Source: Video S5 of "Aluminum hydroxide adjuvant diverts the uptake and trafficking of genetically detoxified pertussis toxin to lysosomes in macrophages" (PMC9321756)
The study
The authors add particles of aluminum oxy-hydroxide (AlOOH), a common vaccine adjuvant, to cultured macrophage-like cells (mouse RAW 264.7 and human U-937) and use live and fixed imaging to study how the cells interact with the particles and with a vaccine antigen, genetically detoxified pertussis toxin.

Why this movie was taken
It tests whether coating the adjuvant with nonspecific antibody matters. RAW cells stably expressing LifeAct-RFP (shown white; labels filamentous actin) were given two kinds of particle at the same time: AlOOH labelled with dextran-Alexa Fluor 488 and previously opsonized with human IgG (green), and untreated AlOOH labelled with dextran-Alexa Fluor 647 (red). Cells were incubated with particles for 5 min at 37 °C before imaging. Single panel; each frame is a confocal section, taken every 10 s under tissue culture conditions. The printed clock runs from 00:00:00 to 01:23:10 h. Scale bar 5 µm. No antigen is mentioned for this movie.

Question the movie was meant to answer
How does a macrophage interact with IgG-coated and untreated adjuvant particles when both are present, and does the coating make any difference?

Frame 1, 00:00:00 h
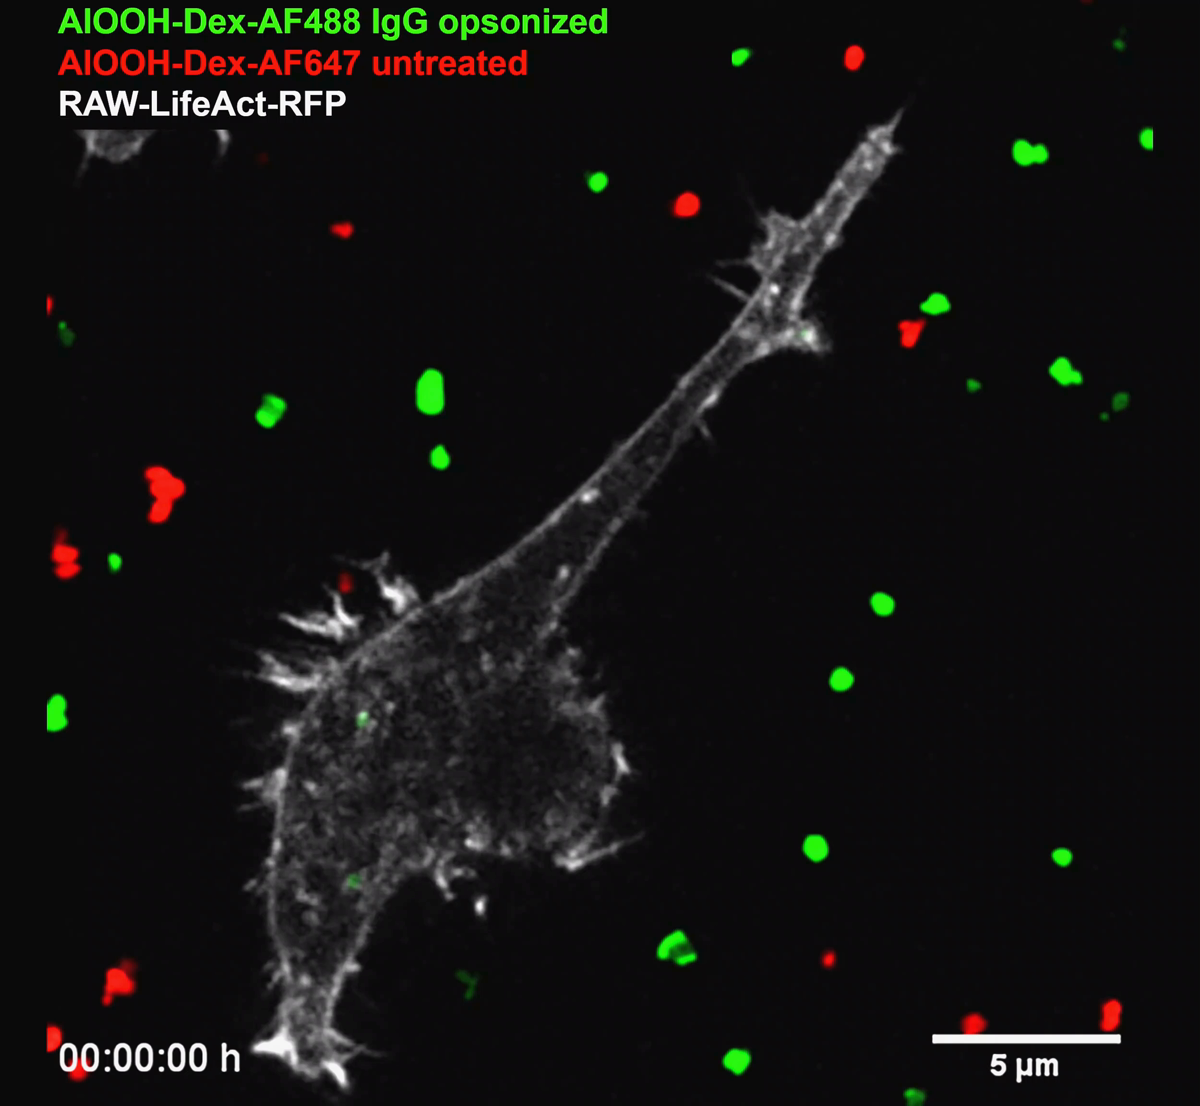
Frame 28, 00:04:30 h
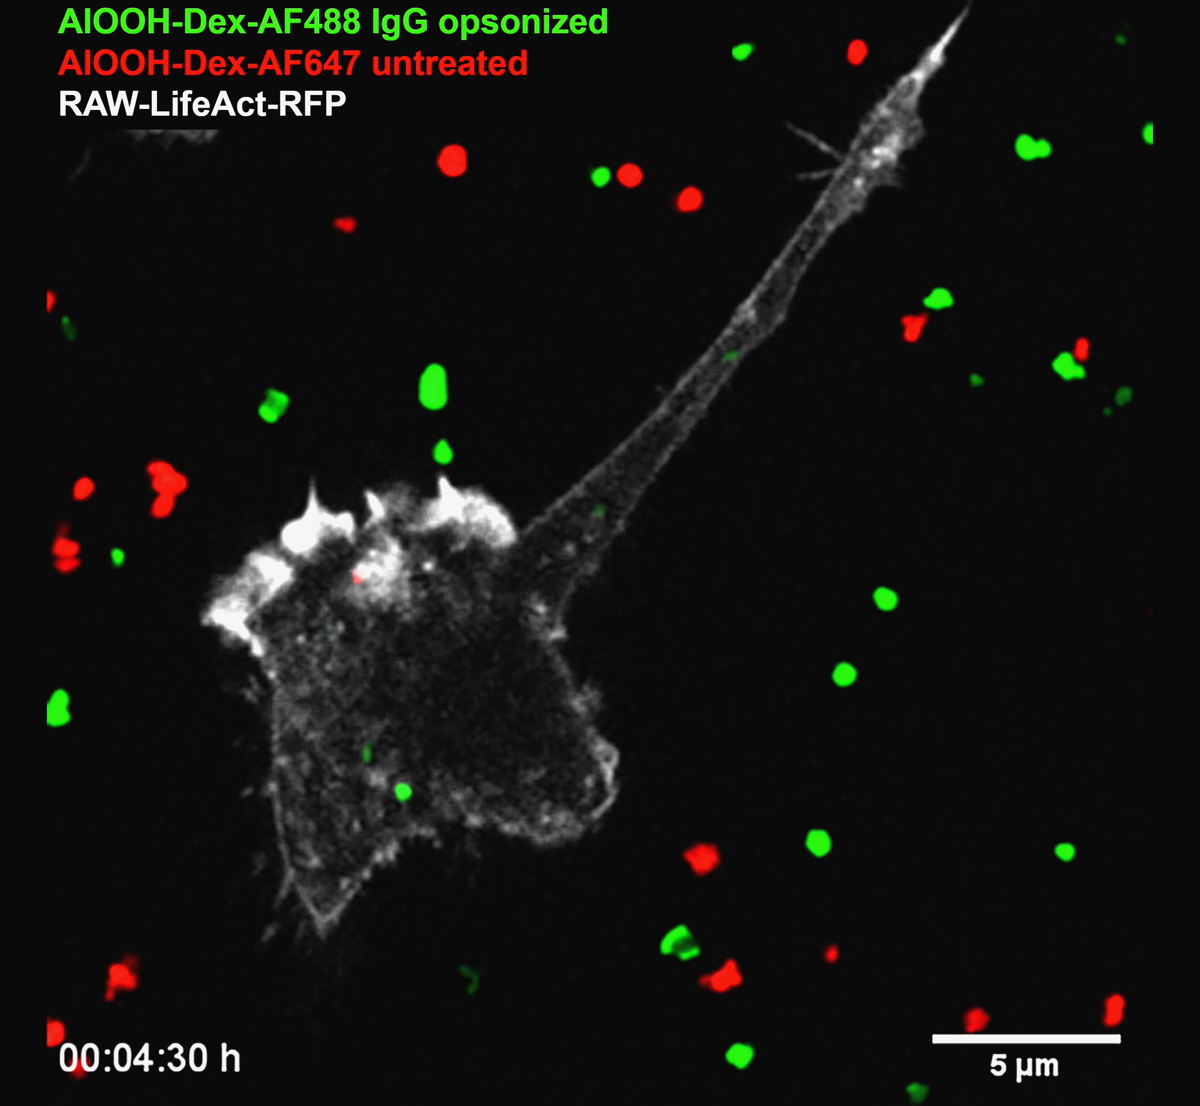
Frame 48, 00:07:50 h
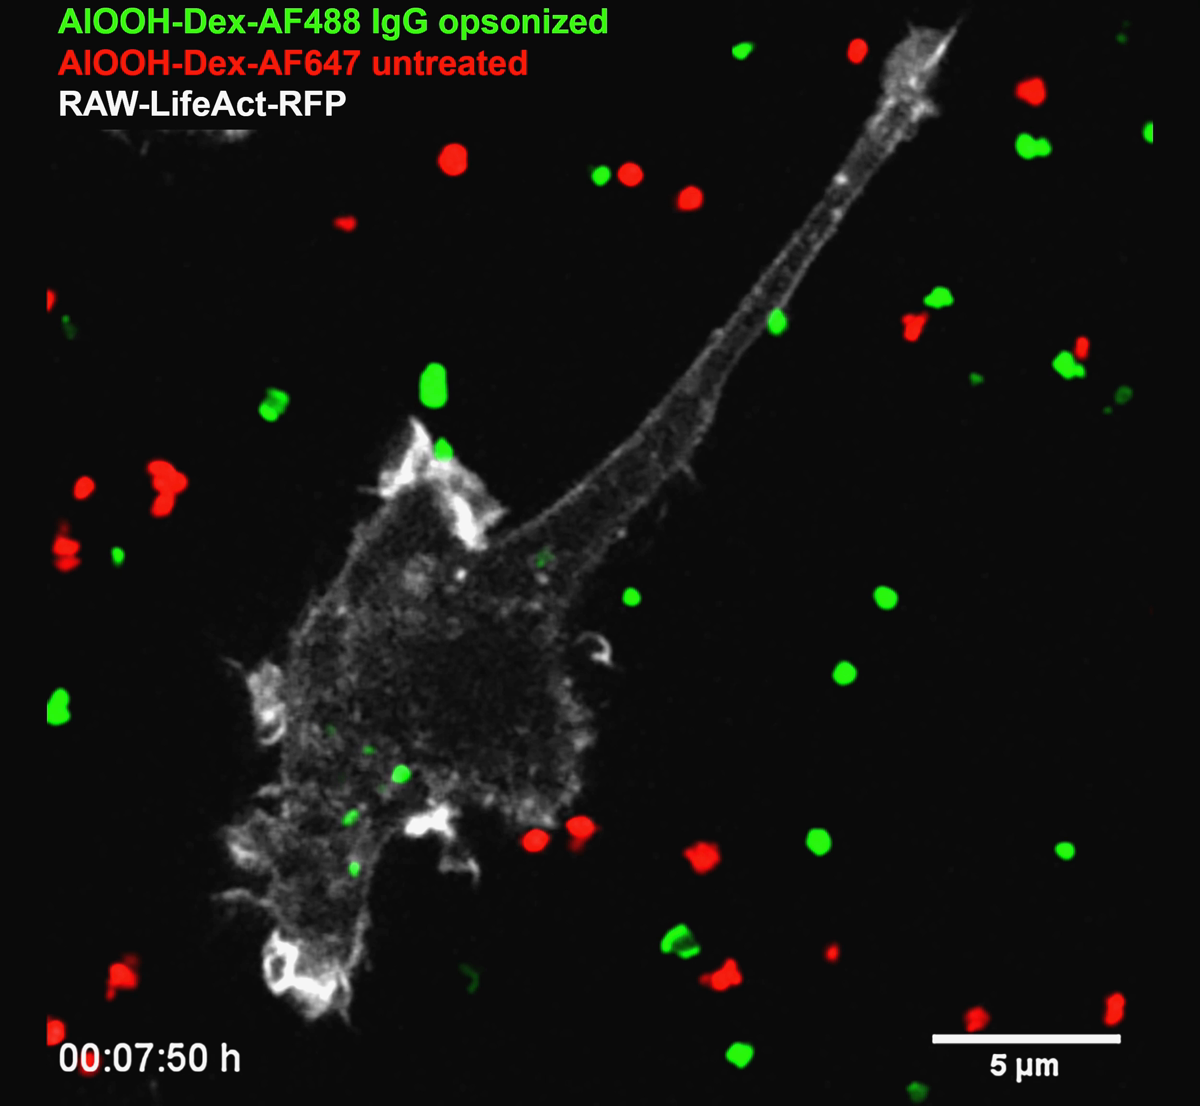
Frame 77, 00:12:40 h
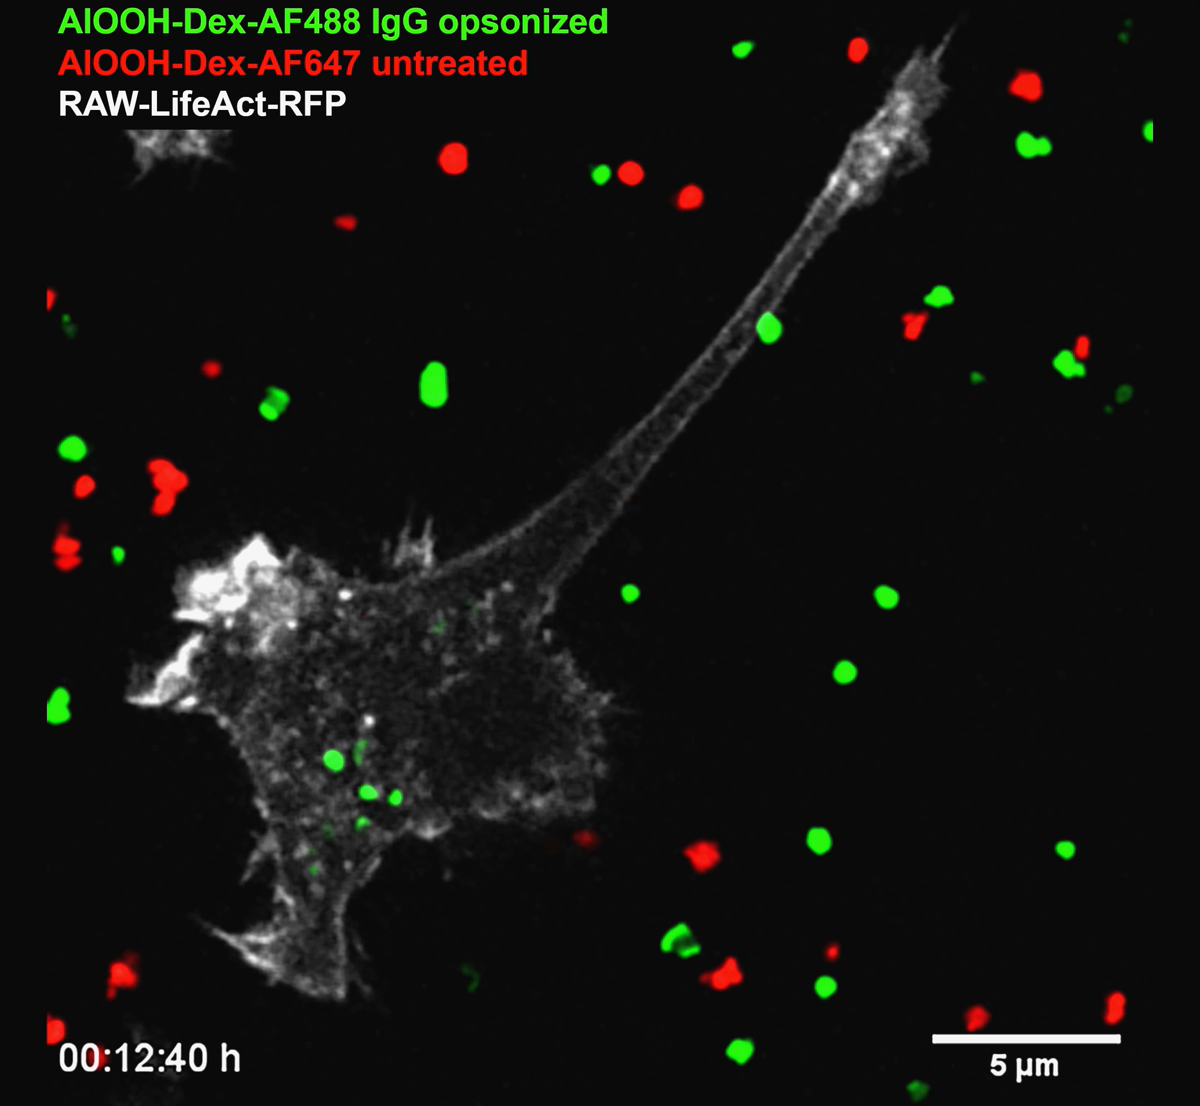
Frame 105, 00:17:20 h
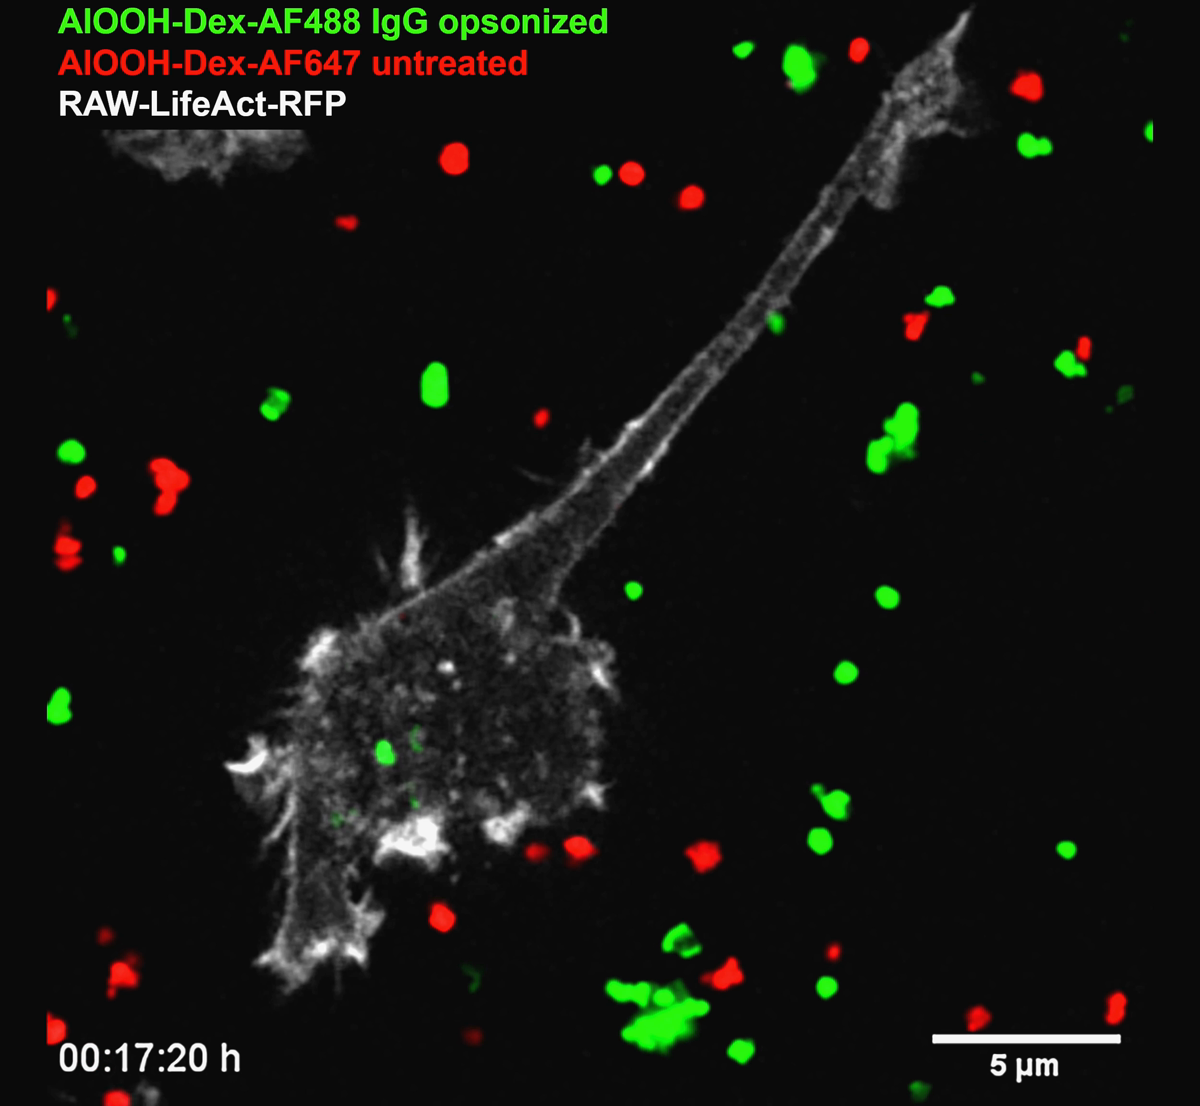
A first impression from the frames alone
An untreated particle gets a compact actin coat and then appears uncoated inside, within about 3 min. The front overruns a faint untreated particle, a LifeAct-dense body of similar size forms, and the particle reappears about 2 µm inside the edge and then loses its actin. This is the coat, uncoat and inward-shift order of phagocytosis without deliberate IgG, and it precedes most opsonized captures. When the edge later withdraws past the original site (around frames 100 to 105), nothing is left there. Inference: adsorbed serum proteins, scavenger receptors or receptor-independent membrane ordering could trigger it. Chance sweeping-in by a large ruffle is also possible.

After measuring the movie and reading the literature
Actin ruffle overruns one uncoated adjuvant particle
In one event in one cell, an advancing macrophage ruffle covered an antibody-free adjuvant particle, a dense clump of actin stood at that spot for about a minute, and the particle was then seen within the cell outline without actin around it, which fits the known way such particles are swallowed.

The sequence is there once, in one cell, but uptake itself is not shown. The tests that would show it (outside-only stain, z-stack, unclipped channels, inhibitors on this event) do not exist for this movie.

Before contact the untreated particle lies still for 16 frames outside the upper flank. The ruffle reaches it at frame 17, shifts it about half a micrometre by frame 19 and covers it. A compact LifeAct body of about 0.5-0.65 um separates from the back of the ruffle, and when red returns at frames 26-27 it lies on that body. By frame 34, 170 s after contact, no actin rim is left around the particle. Stationary particles were steady, and the original site is empty when the edge later withdraws.

Several measurements go against the first reading. The particle reappears only 0.3 um from its start; its depth of 0.9-1.8 um comes from edge advance. A 0.9 um inward step appears only in a faint spot at frame 37. Red cannot be followed through clipped actin at frames 21-25. Of the compact bodies passing my filter, 2 of 3 in frame 24 and 8 of 9 in frame 27 carry no particle, and the ring signal is uneven. The ruffle collapses as actin falls, so the loss may not be coat disassembly. A second untreated particle shows no compact coat.

Ruffle-driven uptake of a non-opsonized particle remains the best account, probably macropinocytosis, but the mechanism is inferred from the paper's bulk experiments. Those show EIPA, LY294002 and latrunculin inhibit untreated AlOOH uptake, while scavenger receptor, integrin and CD11b blocks do not. That weakens the scavenger receptor suggestion; adsorbed serum proteins are untested. Figure 3a and Video S3 show an actin ring around one particle, lost in about 2 min; Video S4 cannot resolve it. So 1 of 2 other actin movies repeats it, with one event.

PMC3032735 already describes this order for non-opsonized silica and latex: an actin ring in 1-3 min, then loss on internalization. What is left as new is only the material and the mixed-particle setting. Actin coating and uncoating without IgG is ordinary, and this event adds an example, not a mechanism.

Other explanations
1. Tight, particle-triggered phagocytosis (adsorbed proteins or a receptor): about 10%. For: body about particle-sized and co-located at both ends. Against: particle-free bodies are common (2 of 3 in frame 24, 8 of 9 in frame 27); receptor blocks in the paper had no effect, though not all receptors were tested. Cells were incubated in 10% FBS medium but visualized in live cell imaging solution, so adsorbed serum is untested.
2. Swept along by the ruffle, with the compact body unrelated: about 12%. For: many particle-free bodies; 50 s without visible red; actin fades everywhere as the ruffle collapses. Against: red returns as a disc or rim on this very body.
3. Particle under or on top of the cell: about 9%. For: only 0.3 um net displacement before frame 37; single plane. Against: it shifted about 0.5 um at frames 17-19 after being immobile; the original site is empty afterwards. Dorsal removal is not excluded.
4. Focus drift, splice or bleed-through: about 1%; stationary particles steady.

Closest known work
Nearest: PMC3032735 (opened): mCherry-actin macrophages with non-opsonized 3 um silica; actin ring begins 1-3 min after binding, complete at 120 s, gone by about 390 s on internalization; naked and non-opsonized latex and silica alike. Same: coat then uncoat, without IgG, in minutes. Differs: larger silica or latex spheres, and an outside-only stain. Left as new: only the material (AlOOH, about 0.5 um) and the presence of IgG-coated particles in the same field.
PMC9321756 (source, opened): ruffle uptake of AlOOH and actin ring in Figure 3a and S3; event not scored in S5.
PMC7948798 (opened): cups from ruffles, but complement-opsonized red cells.
PMC8355319 (opened): macropinosomes from ruffles, no particles.
PMC11596049 (not opened, abstract): non-coated beads engulfed when clustered with IgG-coated beads.

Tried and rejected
Recovering red in clipped actin at frames 21-25 from chroma and luma: undecided, bright-luma pixels are scattered with no disc at the particle. Focus or stage drift: rejected. Following the particle after frame 38: only faint intermittent red at frames 67-120, not linkable. Counting untreated uptake with an eroded mask: late red spots lie near the cell's lower right edge, so not used as an uptake count. Second untreated candidate, frames 431-453: no compact coat. Positive control: dense white actin beside opsonized particles at frames 218-232 is visible by the same view. Not run: a chance-overlap calculation for compact bodies across the movie.

